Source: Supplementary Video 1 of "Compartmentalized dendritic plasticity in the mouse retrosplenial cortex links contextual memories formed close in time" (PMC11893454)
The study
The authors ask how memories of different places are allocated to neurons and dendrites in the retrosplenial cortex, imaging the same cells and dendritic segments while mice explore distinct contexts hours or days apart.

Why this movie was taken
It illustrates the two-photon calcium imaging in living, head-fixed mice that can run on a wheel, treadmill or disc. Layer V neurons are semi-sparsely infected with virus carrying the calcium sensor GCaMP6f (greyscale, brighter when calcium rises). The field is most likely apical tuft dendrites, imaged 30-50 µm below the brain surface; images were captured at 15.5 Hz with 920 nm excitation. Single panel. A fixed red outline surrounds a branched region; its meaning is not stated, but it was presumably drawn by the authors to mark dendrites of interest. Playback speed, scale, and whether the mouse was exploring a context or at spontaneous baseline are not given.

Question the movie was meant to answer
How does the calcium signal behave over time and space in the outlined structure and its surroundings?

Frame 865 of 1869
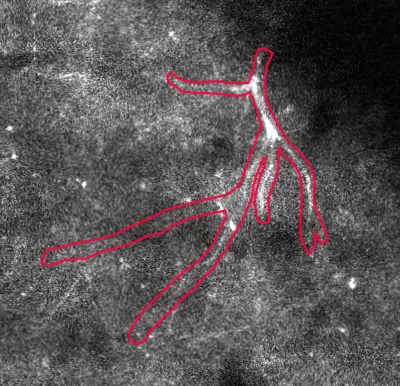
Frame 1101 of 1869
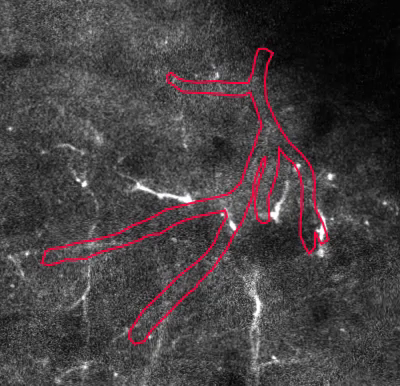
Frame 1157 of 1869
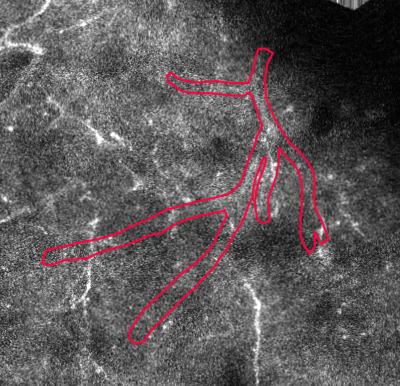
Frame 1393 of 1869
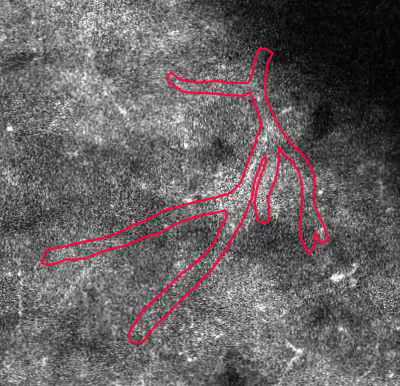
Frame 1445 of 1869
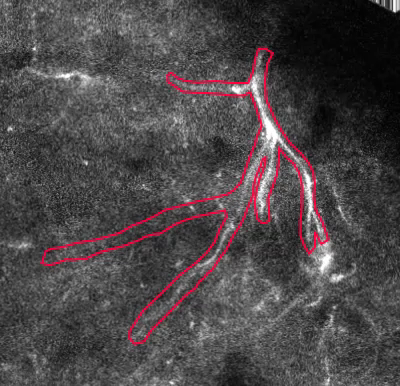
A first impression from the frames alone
Two separately active dendrites appear to share one outlined tree, with the boundary at the branch point. Seen: at frames 694 and 1869 a sharp line begins at the main branch point and runs to the upper long branch while the trunk is dim. At 1445 and 1561 the trunk group and lower long branch are bright and the upper long branch dim. The line's upper end points toward the far edge of the outline rather than bending into the trunk, and it hugs one side of the connecting stretch. Inference: a second neuron's dendrite diving at that spot is the likelier reading, but a sister branch with its own spike remains possible. Either matters, because averaging the whole outline would mix two signals. Branch-restricted events in a layer V tuft would bear on dendrite-level memory allocation.

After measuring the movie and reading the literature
Two independent calcium signals inside one outlined dendrite
In one movie, one long branch of what is drawn as a single nerve-cell dendrite lights up on its own schedule, overlapping with the rest no more than chance, and its glowing line seems to cross the main stem, so it may well belong to a different neuron.

Whether the odd branch belongs to another neuron cannot be settled here: that needs a depth stack, and there is only one plane, one tuft and one movie. What can be tested is whether it fires separately and where its line goes.

A pyramidal cell's apical tuft often acts as a family: when a strong calcium event fills the trunk, the branches follow. In this outlined retrosplenial structure the trunk and the lateral, right, middle and lower long branches do so (mean r=0.80). The upper long branch does not. Its distal part responds at 0 of 16 detected trunk peaks, against 13 of 16 for the comparable lower branch. It has six events of its own, near frames 41, 153, 697, 981, 1301 and 1869, always with the stretch that leads to the branch point. A seventh candidate at 1105 proved to be contamination by other processes. The two signals are independent rather than exclusive: 2 of 8 peaks of the cleaned line fall near a trunk event, where chance gives 2.3, and three trunk events, 57, 1341 and 1857, occur while it is active. Motion is at most 0.1 pixel, and display scaling accounts for most of a slight dip at trunk events.

At the junction, a true branch should merge into its trunk. In the average of three events the upper line lies left of the trunk axis below the junction and right of it above. With the trunk quiet, the far edge follows the upper branch (r=0.45, robust to dropping any event) while the trunk axis does not (-0.24). Event by event this is weaker: the far edge is clear at 697 and 1301, confounded by trunk signal at 1869, borderline at 153 and absent at 41 and 981. The line also fades close to a real branch point, and it shows small steps at 5 of 22 trunk events, perhaps spill from the parallel trunk-linked process. These results favour the sister-branch rival.

I still favour a second dendrite crossing at another depth, at about 70%. Reconstructed layer 5 tufts in visual cortex show sibling correlations near 0.92 and about 3% branch-specific events (PMC6974354), and independent events are rare in motor cortex (PMC6821494).

The paper titles the video 'branch-specific activity', so separate firing is its own message. In the passages searched it does not trace this branch or discuss a crossing, and Fig. 3d is too coarse to decide. Its correlation-based clustering would keep the two signals apart. What is new is small: a published example of branch-specific activity in which branch and trunk may belong to different cells. Averaging the outline follows the trunk (r=0.87) and hides the other signal (0.10).

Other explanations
1. Sister branch of the same tuft with its own events and a decoupled neck (about 23%). For: authors title the video branch-specific activity; putative independent branch events are shown in layer 5 tufts (PMC6821494); the line fades near the hub; tip absent in 2 of 6 events; small line steps at 5 of 22 trunk events. Against: distal UL silent at 16 of 16 detected trunk peaks while LL follows at 13 of 16; trunk axis falls rather than rises with UL (r=-0.24). Untested: depth continuity.
2. Axon or superficial non-layer-V dendrite (a subset of the second-cell reading; cannot be separated). The Syn-promoter virus is not layer-specific by itself.
3. Motion or focus artefact (<3%). Against: xy shift ≤0.1 px; UL brightens while trunk does not. Z movement not measured directly.
4. Display scaling (<2% for the main effect). It does explain most of the apparent UL dip at trunk events: control ridges range -6.7 to 8.3, normalised dip -0.07±0.03.
5. Blur of the UL line into the far edge: not fully excluded for the tip signal; the line is about 8 px wide and the tip about 10 px from its bright end, but blur would light the trunk axis at least as much, and it does not rise.

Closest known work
Nearest: PMC6974354 (opened by passages). Mouse V1 layer 5 tufts, reconstructed: siblings r=0.92, about 3% branch-specific, and a branch of another neuron in the same field uncorrelated. Same: GCaMP6f tuft field with an uncorrelated branch. Differs: they knew the parent cell; other area. What is left as new: only that this particular published illustration of branch-specific activity contains a branch whose line appears to cross its supposed trunk.
PMC6821494 (opened by passages): motor cortex; most dendritic events coincide with global ones, rare independent ones most frequent in layer 5 tufts, with a putative independent branch event. Same: branch active, trunk silent. Differs: parentage known.
PMC11893454 (source, opened): labels the movie branch-specific.
PMC10515957 (maskNMF, not opened, search text only): signal mixing per pixel is a known problem.
Cichon and Gan 2015: seen only as cited, not opened.

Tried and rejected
UL leading trunk by a fixed delay: median 40 frames, chance 39.5, p=0.51. Mutual exclusion or locking: 2 of 8 line peaks within 12 frames of a trunk event, chance 2.3. UL event at 1105: contamination. Suppression of UL at trunk events: mostly display rescaling. Bright spot at (289,109) as the continuation of UL: r=-0.18. Lateral shift: ≤0.1 px. Slower UL kinetics: half-rise 8-28 frames against 8-16 for the trunk, five events including overlapping ranges; not claimed.

